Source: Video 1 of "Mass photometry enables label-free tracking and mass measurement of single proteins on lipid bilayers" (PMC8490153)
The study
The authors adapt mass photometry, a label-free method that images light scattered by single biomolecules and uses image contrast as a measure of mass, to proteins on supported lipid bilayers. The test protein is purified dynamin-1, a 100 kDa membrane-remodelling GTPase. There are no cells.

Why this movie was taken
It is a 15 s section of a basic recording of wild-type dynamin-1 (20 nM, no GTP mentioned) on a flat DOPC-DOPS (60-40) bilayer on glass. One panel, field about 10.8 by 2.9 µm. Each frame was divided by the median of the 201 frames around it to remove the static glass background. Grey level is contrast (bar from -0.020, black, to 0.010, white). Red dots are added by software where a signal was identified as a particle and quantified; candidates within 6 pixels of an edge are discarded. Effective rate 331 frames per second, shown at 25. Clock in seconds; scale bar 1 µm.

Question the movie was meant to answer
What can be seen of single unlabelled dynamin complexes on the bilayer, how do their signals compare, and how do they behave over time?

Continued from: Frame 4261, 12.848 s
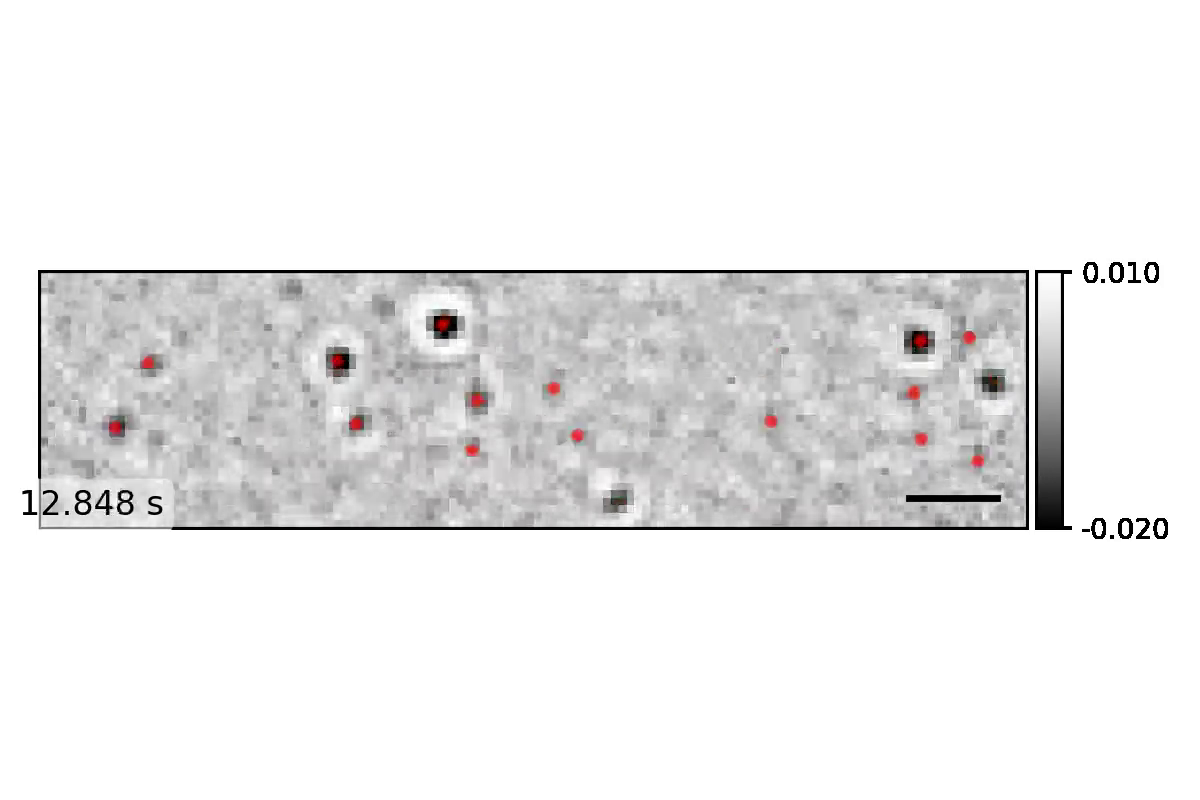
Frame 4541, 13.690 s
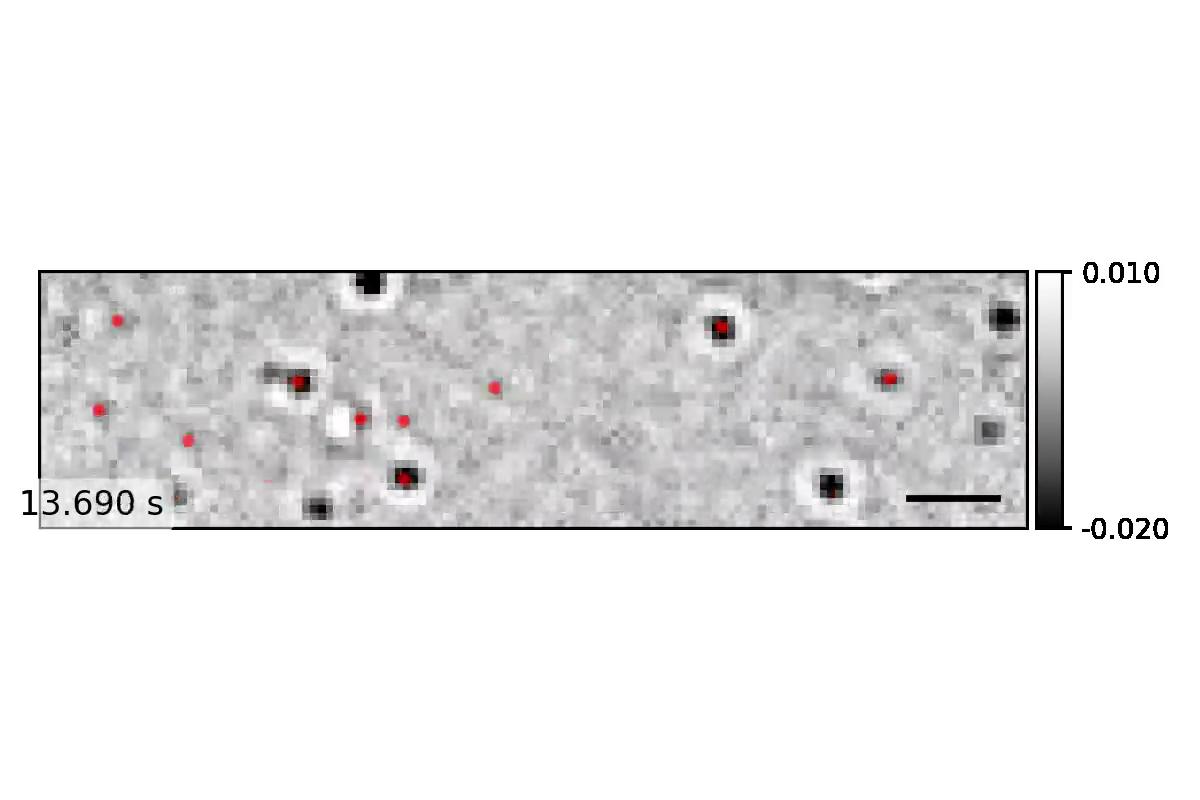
The scatterer held below centre is still swinging around its point, and the heaviest free complex leaves the view. The held signal and its pale imprint recur within about 0.2 µm, clearly at 13.581 s, and are faint by 13.690 s. Similar faint spells occurred before, and the median hides it when it stays near its mean position, so escape or unbinding need not be invoked.

The heaviest complex drifts out across the upper edge at about 12.96 s. Two other strong complexes close to about 0.5 µm at 13.011 s, then one moves toward the same edge and only one remains nearby at 13.147 s. Its ring is no stronger, so departure of one fits better than merger. That survivor and another complex from the lower edge can be linked toward 13.690 s, at roughly 0.4 and 0.8 µm²/s, so lasting attachment is not unique to one particle.

Near-black complexes rise from three to about six, probably by exchange or fresh binding, while marks fall from 15 to about 10. The large ringed scatterer in the upper left corner at 13.554 s shifts by about 13.608 s and is not evident at 13.690 s, so it may be a mobile vesicle or aggregate rather than assembling dynamin.

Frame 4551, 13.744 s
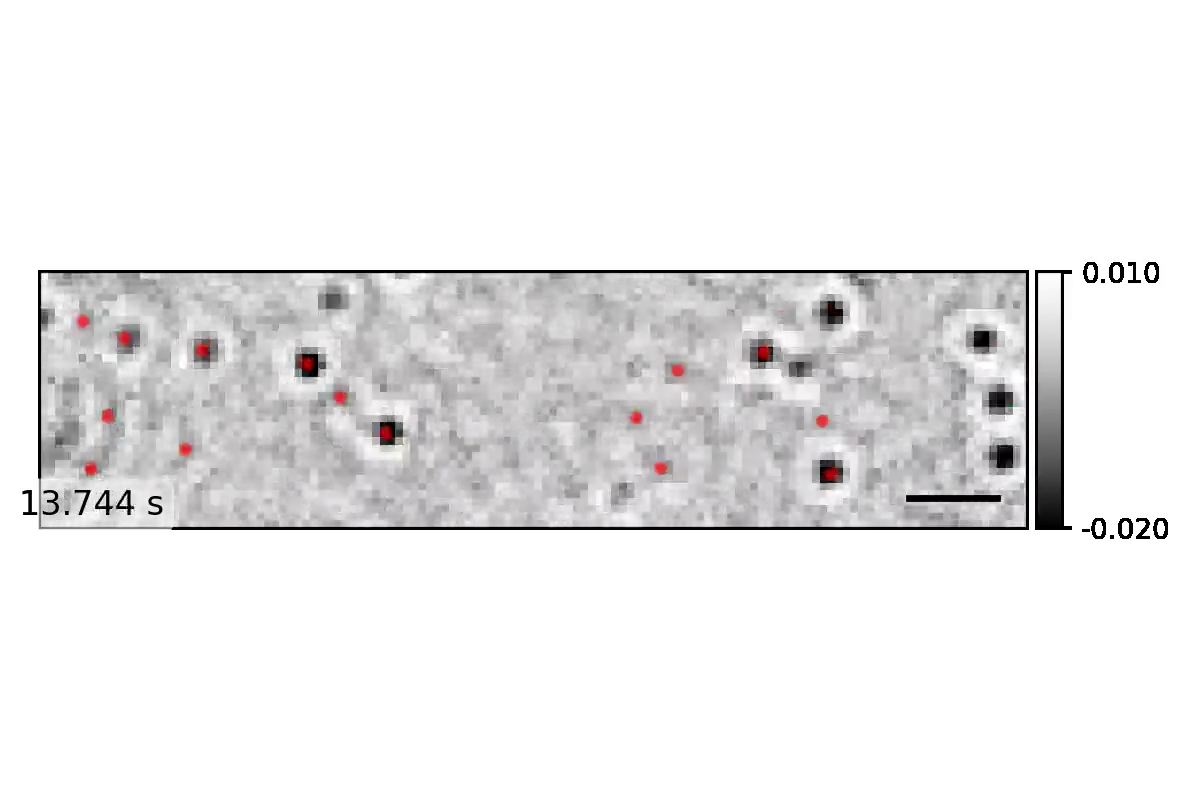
Several heavy dynamin complexes stay bound and keep diffusing, while neighbours cross in and out of view. Over 54 ms, four dark spots can be linked: two in the left half, the lower right one and the upper one by the right edge. Their steps of about 0.05 to 0.4 µm suggest roughly 0.2 to 0.7 µm²/s, with two steps each. The lower right complex moves about 0.3 µm and almost returns, so a small net shift need not mean trapping.

At the right edge three near-black complexes now form a column, but gaps of about 0.6 µm favour separate neighbours over a helix. The middle one probably crossed the edge. The lowest lies near a weak signal from 54 ms before; replacement is likelier than such fast growth. The complex at the upper edge probably drifted out.

Marks rise from about 10 to 15, mostly on faint signals. Two near the arcs at the left edge may be false, reflecting an out-of-view scatterer, so net recruitment remains unproven.

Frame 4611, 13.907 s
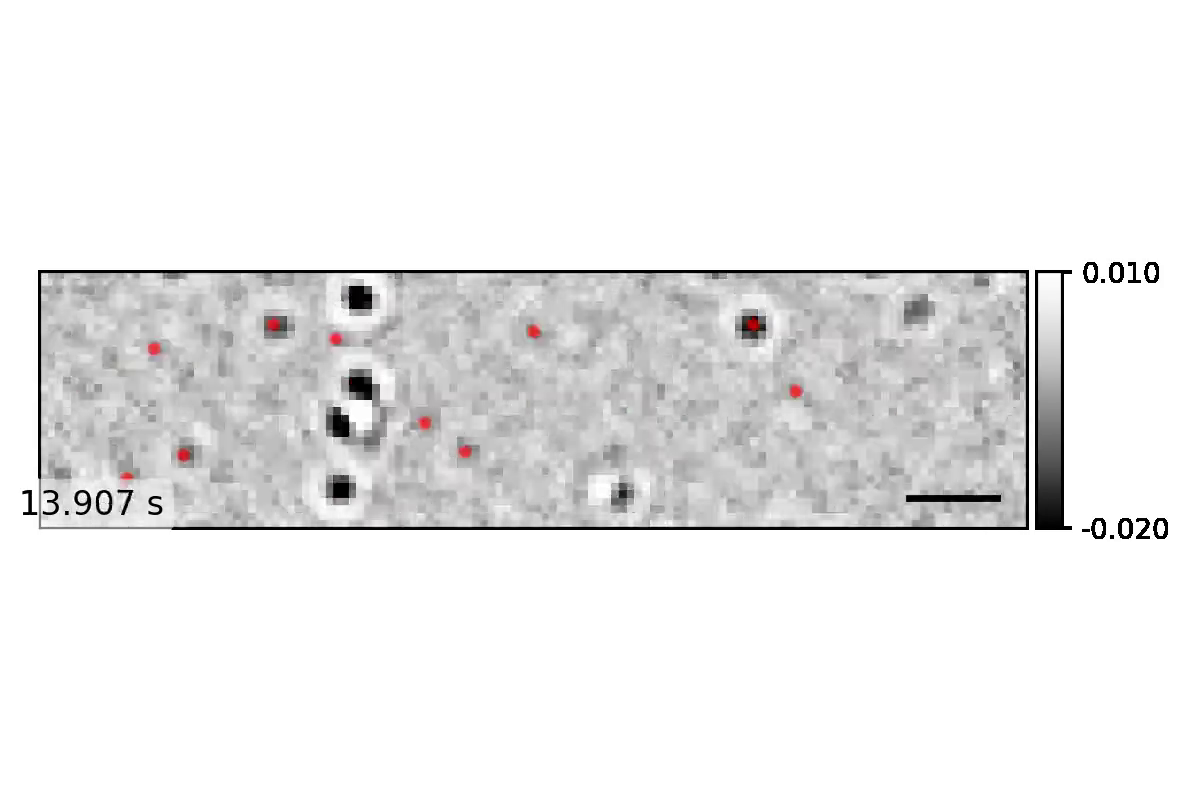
Two heavy dynamin complexes on the left probably stay bound and drift together with newcomers into a column by chance. The upper one links throughout in steps of 0.05 to 0.3 µm, roughly 0.4 µm²/s; the lower gives about 0.25 µm²/s after an early 0.8 µm jump that may be replacement. Gaps of about 0.5 to 0.9 µm argue against a helix. The former right-edge column breaks up within 55 ms, supporting separate neighbours.

Within the new column, an intermediate signal becomes near-black in 27 ms beside a bright patch. This lies on the left-of-centre point where a dark and pale pair has recurred since the start, so the patch is probably the median's imprint of a scatterer held there. That scatterer swinging out, or overlapping with a passing complex, explains the darkening better than such rapid growth.

Near the lower centre, the other held scatterer is again clear: its signal stays within about 0.1 µm from 13.799 s, beside a pale imprint 0.25 µm away, at the same point as before.

Marks fall from 15 to 10, but all four near-black column complexes are unmarked, so this is not net loss.

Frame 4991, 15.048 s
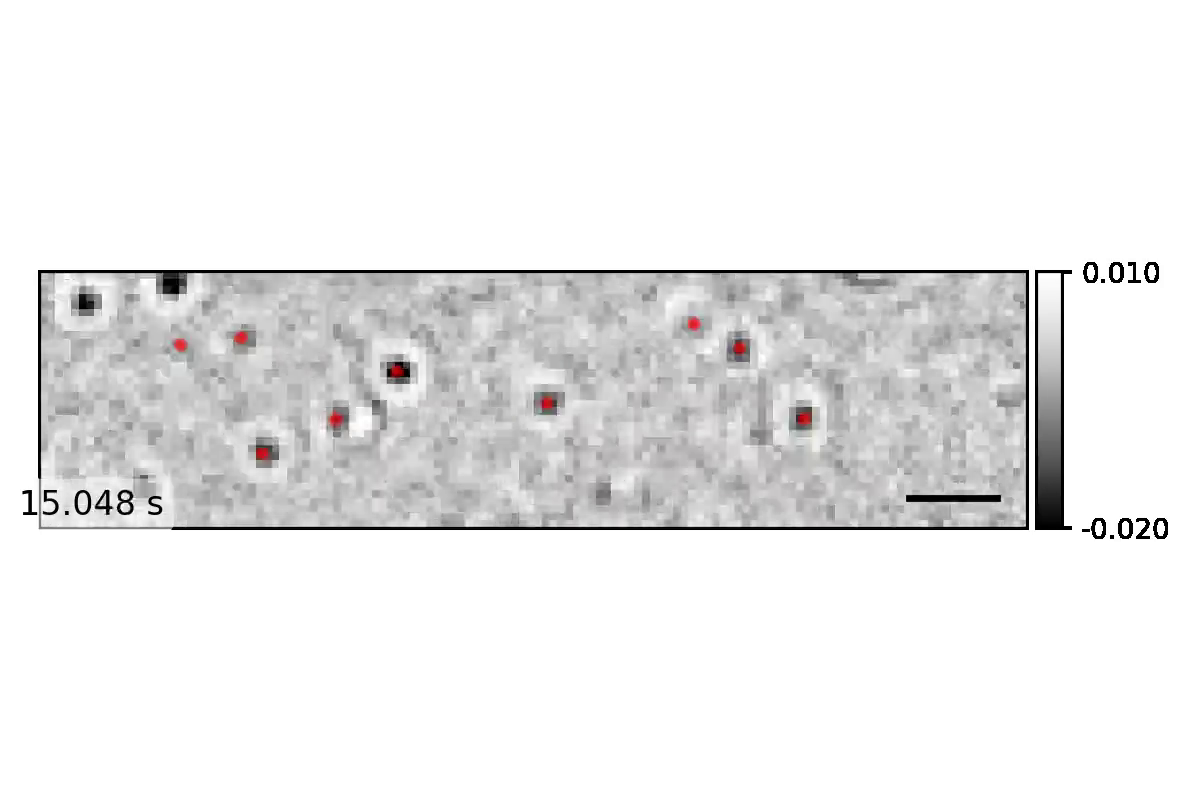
At least two places on the bilayer still hold a scatterer, while free dynamin complexes keep diffusing. Near the lower centre, a dark signal with a pale median imprint returns in many looks, strongly from 14.315 to 14.668 s and weakly at 15.048 s, always around the point occupied at 0.000 s. The left-of-centre point does the same beneath the former column. Because an imprint needs long occupancy, one lasting, tethered object at each site fits better than a patch that captures successive complexes, though rapid replacement cannot be excluded.

On the left, a strong complex can be followed from 14.098 to 14.478 s. It wanders over about 0.7 by 0.9 µm at roughly 0.7 µm²/s and ends close to its start, so its small net shift is chance return, not slow motion. It passes over the left-hand site, which makes its identity less certain. Two dark spots lie there at 14.668 s, merge optically into one at 14.695 s and are distinct again by 14.749 s, once more without proven assembly.

Near-black complexes fall to one at 14.288 s, then number about six at 14.668 s, suggesting exchange or binding rather than growth. Marks go from 10 to 9, showing no net recruitment.

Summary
Purified dynamin-1 binds an anionic, fluid bilayer, probably through its PH domains, and its complexes then diffuse in the membrane. Scattered light scales with mass, so unequal darkness reports unequal amounts of dynamin without a label. From 0.000 s, near-black, intermediate and barely visible signals coexist. No original arrangement survives to 1.901 s, but some complexes stay bound for seconds: the heaviest-looking ones link from 1.93 to 5.16 s and from about 10.05 to 12.96 s, each at roughly 0.35 µm²/s, and the second leaves across the upper edge. Lighter mobile complexes mostly give 0.5 to 1 µm²/s. Complexes crowd, overlap and part (3.966, 6.981, 12.549 and 14.695 s), with no demonstrable merger; one heavy complex may have split or been replaced at about 5.19 s. Near-black signals thin out around 8.176 s and return by 8.502 s, probably by exchange or fresh binding. A few scatterers never leave their place, notably near the lower centre. Marked particles number 15 at the start and 9 at the end, averaging about 9 without a trend, so I see a fluctuating population with no net growth and no sign of membrane remodelling.

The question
Partly answered. Individual unlabelled complexes are clearly visible as compact dark spots of unequal contrast (0.000, 10.947 and 15.048 s). Allowing for the saturated cores, isolated spots range from about 0.006 to 0.03, most commonly near 0.012, with a shoulder near 0.018 and a tail to 0.03, which supports mixed oligomeric states. Lateral motion and attachment lasting 3 s are well supported by links every 27 ms. The frames do not give oligomer numbers: the faintest signals approach noise and no mass calibration is shown. Companion recordings sampled at every frame, described by their captions as a dissociation (wild type) and an association (ΔPRD), do show contrast falling and rising, so the method can catch such events; here they are not securely distinguished from fast diffusion, edge exchange and optical overlap. Marks both miss and probably overcount particles, and the median hides still ones.

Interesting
First, fixed places hold scatterers for the whole movie. At three points, near the lower centre, left of centre and near the right edge, a dark signal swings by about 0.1 to 0.25 µm in all directions around a pale imprint whose position varies by only about 0.1 µm, from 0.000 to 15.048 s. Imprints appear there in about 44, 23 and 20% of looks, against about 3% elsewhere. A tethered object, such as dynamin at a defect or an unfused vesicle, fits better than repeated capture. Confidence is high for permanence of the sites, low for their identity. Test: image the same area before adding dynamin, and use longer medians.

Second, mobility seems to fall with apparent mass: among free complexes the heaviest move at about 0.4 µm²/s and lighter ones nearer 0.9, though individuals vary widely. In other work, membrane-bound MinDE complexes show size-dependent diffusion (PMC8490154). Extra lipid contacts could add drag here. Confidence is moderate to low, because few heavy complexes were followed and identity swaps inflate the speed of lighter ones. Test: mass-diffusion plots at full frame rate, PH-domain mutants and varied DOPS.

Third, encounters rarely, if ever, look productive. Assembly may need curvature, orientation or higher density. Confidence is moderate for separation, low for cause. Test: stalk-interface mutants, concentration series, nucleotides and curved membranes.

